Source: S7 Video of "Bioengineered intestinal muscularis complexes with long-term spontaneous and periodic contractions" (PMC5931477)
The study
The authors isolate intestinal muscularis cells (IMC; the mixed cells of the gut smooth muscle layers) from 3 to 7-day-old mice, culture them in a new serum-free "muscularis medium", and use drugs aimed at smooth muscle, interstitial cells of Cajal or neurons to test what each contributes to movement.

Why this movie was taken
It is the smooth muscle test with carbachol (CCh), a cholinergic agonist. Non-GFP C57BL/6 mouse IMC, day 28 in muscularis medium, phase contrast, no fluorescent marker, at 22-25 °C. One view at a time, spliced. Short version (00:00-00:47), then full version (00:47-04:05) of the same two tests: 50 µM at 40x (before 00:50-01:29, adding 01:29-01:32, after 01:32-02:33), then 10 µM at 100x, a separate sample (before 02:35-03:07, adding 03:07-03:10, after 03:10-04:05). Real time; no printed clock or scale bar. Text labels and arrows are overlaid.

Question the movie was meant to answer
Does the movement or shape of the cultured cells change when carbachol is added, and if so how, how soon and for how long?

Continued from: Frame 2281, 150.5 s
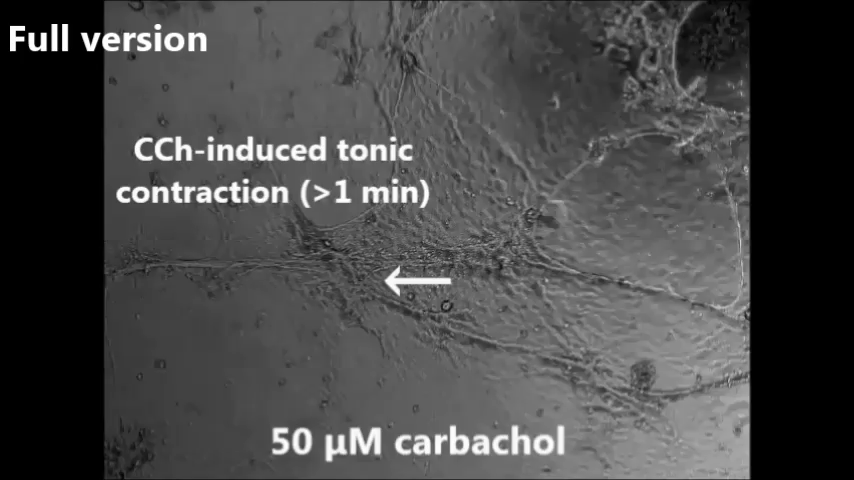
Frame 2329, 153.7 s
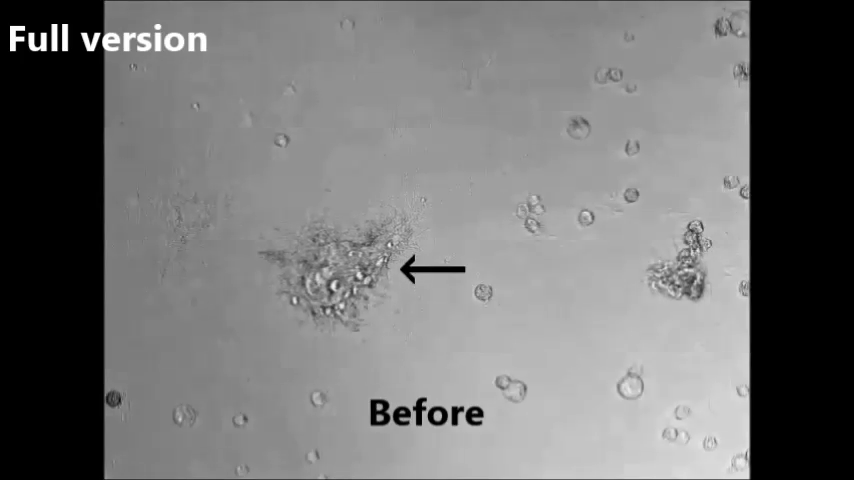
The muscle network is still partly shortened when its recording ends at 151.6 s, about 64 s after onset: the knot stays packed and the main cords stay straight, although the lower cord has eased. With the caption gone, a strand can also be seen rising from the node along the upper gap, so the shortened sheet is probably held by pulls from several directions. Full relaxation was never filmed, so the duration is a minimum. Without washout or muscarinic block, active force cannot be separated from cells stuck in a new shape.

The movie then returns to the separate, undrugged cluster. Its inner cells look spread, with refractile cells spaced out above the flattened fringe, and the neighbouring clump still touches its rounded cells, as it did before the fluid disturbance in the short version. The muscle here probably has low myosin phosphorylation between beats, though one frame cannot show its phase. The longer baseline should show how regular its beats are.

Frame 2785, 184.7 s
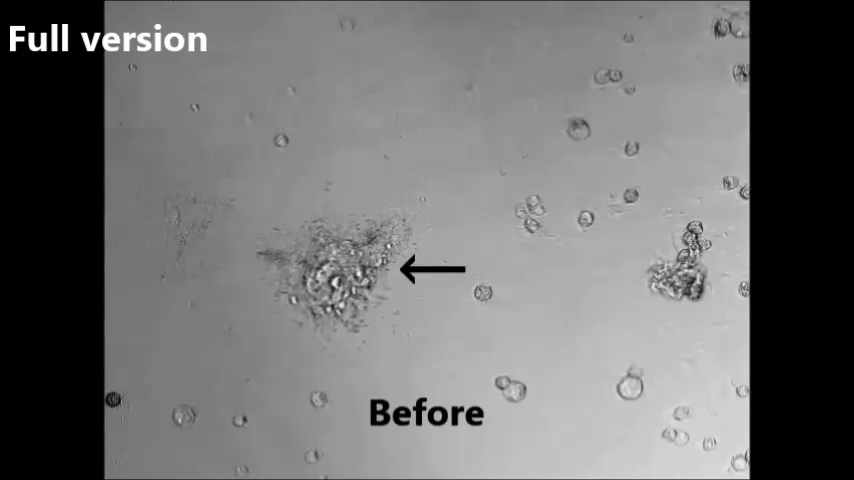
The small cluster beats steadily without drug. Clear contractions come near 160.1, 163.9, 167.2, 170.6, 173.9, 177.2, 180.6 and 183.9 s, about every 3.4 s or 17-18 per minute, with weaker movement before them. In each, the cells on the arrowed side and the refractile cell at the lower left edge draw toward the centre together within about 1 s, then drift back over about 2 s. The outer fringe and far-left tip hold their places, as expected if muscle pulls against adhesions to the dish, and loose cells and the neighbouring clump stay put.

The intervals are regular but the depth is not: the beat near 177 s is about twice as deep as its neighbours, so calcium entry, or the number of cells recruited, probably varies from cycle to cycle. Fast shortening and slower return fit a brief depolarisation followed by calcium removal, myosin dephosphorylation and elastic recoil. No lasting tone builds up.

The rate is close to that of the separate network, so a similar pacing mechanism may work in both; no cord links this cluster to other cells, so its pacemaker is probably local. Carbachol must now produce a shortening that does not reverse within about 3 s.

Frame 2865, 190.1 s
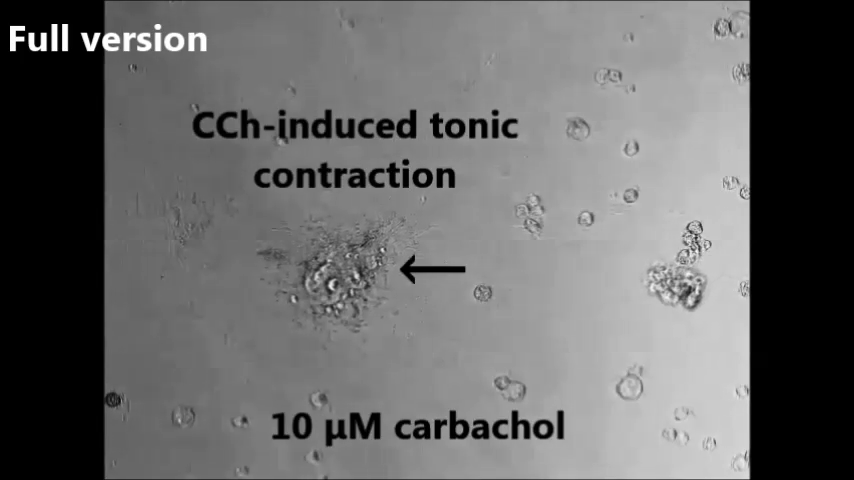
The arrowed cluster stays spread through the fluid disturbance and only begins to draw in at the end of this interval, about 3.5 s into the 10 µM addition. Its cells are apart from 188.6 to 189.6 s. At 190.1 s those on the arrowed side have moved toward the centre and the refractile cells look crisper, a step no larger than a spontaneous beat, so this frame alone cannot show a tonic contraction even though the caption announces one.

With beats every 3.4 s and the last at 183.9 s, a spontaneous beat is about due, so the drug's first effect may be mixed with one. Darkness from 186.7 to 188.2 s could hide another.

The neighbouring clump parts from its rounded cells by 188.3 s and is reshaped by 190.1 s, while loose cells hold still. This matches the short version, so it is the same footage and still fits fluid rocking a weakly attached mass.

The main disturbance has therefore passed without triggering lasting shortening, which favours a chemical trigger if contraction now builds. During this lag, carbachol is probably still mixing and binding M3 receptors, with calcium and myosin phosphorylation yet to rise enough.

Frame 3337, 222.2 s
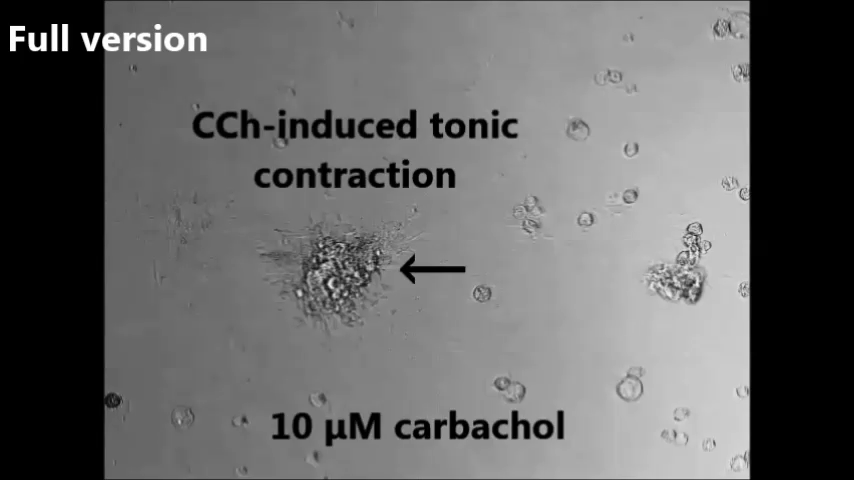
The arrowed cluster goes into a sustained contraction and its beats almost vanish. The draw-in begun at 190.1 s reaches beat depth by 190.5 s and eases only slightly around 191.5-192 s. The cells then crowd past that depth into a dense mass by 195.5 s, most compact around 200.8 s. The refractile cell at the lower left edge ends further in, while the far-left tip barely moves, as expected of muscle pulling against firmer outer adhesions. Loose cells stay put.

Nothing returns to the spread state for at least 32 s, while the baseline cycle lasted 3.4 s, and movement of the edges falls to a small fraction of a beat. A stable tone has replaced the rhythm, or the muscle is too short to show it. From 206.2 s the mass becomes slightly more open, with more fringe strands visible, probably slight relaxation with some focus change.

M3-driven calcium release probably starts the shortening, with calcium entry and restrained myosin phosphatase maintaining it. In knockout mice, the M3 component of carbachol contraction persists while the M2 component fades (PMC7831928), so the hold fits M3 signalling. ICC or neuronal contributions remain untested here.

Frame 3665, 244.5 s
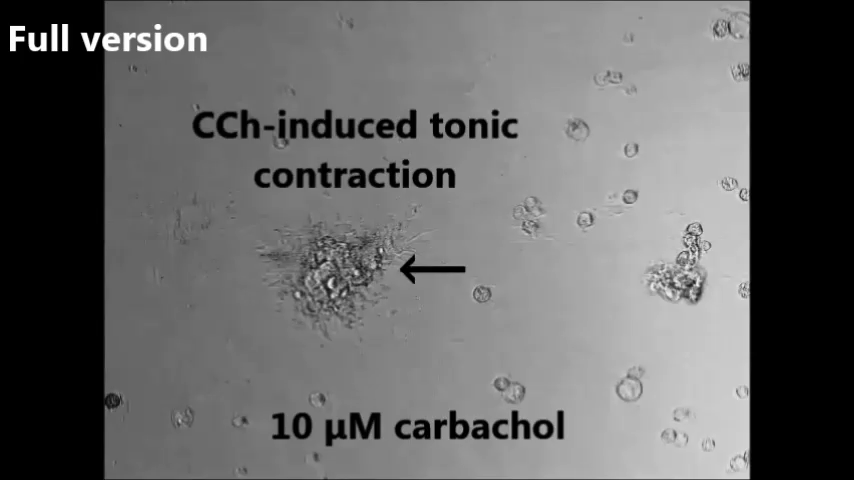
The arrowed cluster slowly loosens while carbachol is presumably still present, and small beats return. From 222.2 to 244.5 s its crowded mass becomes less dense, and a lighter space opens between the central ring of cells and the cells on the arrowed side, which edge outward. Loose cells keep their places, so this is probably partial relaxation, though focus may add to it.

From about 229 s the cells on the arrowed side again draw in briefly near 231, 234, 239 and 244 s, with the opposite edge moving inward in most of them. These beats are about a third of the baseline size and come about every 3-5 s, somewhat slower and less regular than before. The pacemaker has therefore survived, and its output becomes visible again as the muscle lengthens.

Falling calcium, M3 desensitisation or recovering myosin phosphatase could explain the loosening, as could slipping adhesions; recovery of the calcium current that carbachol suppresses could strengthen the beats.

Overall, both samples shorten within seconds and far outlast their beats: at least 64 s at 50 µM, and over 50 s with slackening at 10 µM. Different architectures prevent a dose comparison, and without blockers the response cannot be assigned to muscle alone.

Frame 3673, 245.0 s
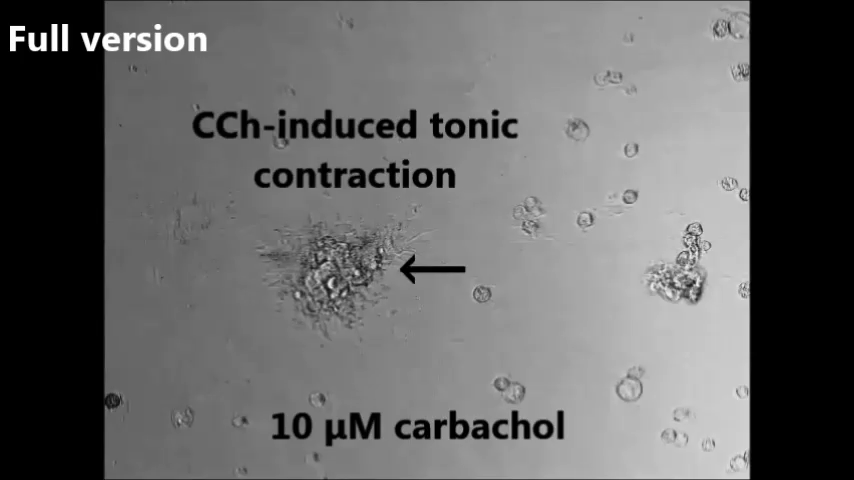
The arrowed cluster does not visibly change over this last half second: its ring of cells, the cells on the arrowed side and the fringe strands all keep their positions. That is expected if it is loosening over tens of seconds, and it shows that no fast beat-like movement is under way at this moment, though not that beating has stopped.

The recording therefore ends with the cluster partly shortened, so neither sample is seen to relax fully under carbachol. Myosin activation in the muscle has probably fallen from its peak without returning to the resting level, but slipped adhesions or a lastingly altered shape could look the same. Washout, or a muscarinic blocker such as atropine, would show whether the remaining shortening still depends on the receptor, and blocking nerve activity would help separate direct from neural effects.

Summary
Gut muscle-layer cells in this culture form contractile units that beat rhythmically without drug. Calcium entry probably activates myosin in smooth muscle, which pulls against cords and adhesions; ICC or neurons may pace it, but phase contrast cannot identify them. In the network, the cells beside the large gap and the lower cord each beat about every 3.6 s, one after the other, until the rhythm became uneven after 76 s. The separate small cluster beat about every 3.4 s (clearest from 160 to 184 s). At 50 µM carbachol the network's regions shortened together from about 87 s, to roughly the depth of a spontaneous beat, and stayed there. The lower cord eased from about 112 s, and small, slow beats returned in it by 133-147 s while the knot held. At 10 µM the cluster stayed spread through the fluid disturbance, drew in from 190.1 s, was most compact near 200.8 s, and lost nearly all its beats. It then slowly loosened, and small beats returned from about 229 s. Muscarinic calcium release, calcium entry and restrained myosin phosphatase probably explain the sustained shortening. The short version shows the same footage.

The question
Yes: carbachol addition is followed by a change from rhythmic, reversible beats to sustained shortening with beating suppressed. At 50 µM it began within about 1 s of the caption (86.5-87.4 s) and lasted at least 64 s, to 151.6 s, though the lower cord recovered about half its length. At 10 µM it began about 3.5 s after addition (190.1 s), built over about 10 s, and persisted for over 50 s while slackening. Neither sample was seen to relax fully. Beating was suppressed only for a time: weak beats reappeared in both samples, about 40 s or more after addition. The movie answers clearly whether shape and movement change, but only partly how soon and how long: fluid enters before or with the caption, a beat was due at each onset, and filming ends first. With one sample per dose, different cultures, and no vehicle control or blocker, it cannot establish dose dependence or direct muscle action.

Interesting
1. The two network regions beat one-to-one, but the delay between them shrinks from about 2 to 1 s (49.8-76.9 s) before cycles are skipped. This suggests loosely coupled pacemakers or changing conduction; the rhythm is clear, its cause uncertain. Calcium imaging with gap-junction block would test it.

2. A small cluster with no visible link to other cells beats as regularly as the network, so few cells seem to suffice for pacing. The rhythm is certain, the pacemaker's identity is not. In the study's other cultures, movement continued in 10 µM tetrodotoxin but fell to background in 300 µM niflumic acid, which favours chloride channels such as those of ICC over neurons, though neither drug is fully selective. Staining for KIT and ANO1, and a selective ANO1 blocker, would help.

3. Weak beats return on top of the carbachol tone, at about a quarter to a third of baseline size (about 133-147 s at 50 µM; 231-244 s at 10 µM). The pacemaker probably survives while muscarinic suppression of calcium current, known in mouse ileal muscle (PMC7831928), weakens its output; desensitisation or a shorter muscle could also explain it. Confidence is moderate, because the movements are small, but opposite edges move together and loose cells do not. Simultaneous calcium and force recording, with atropine and washout on matched cultures, would separate these.

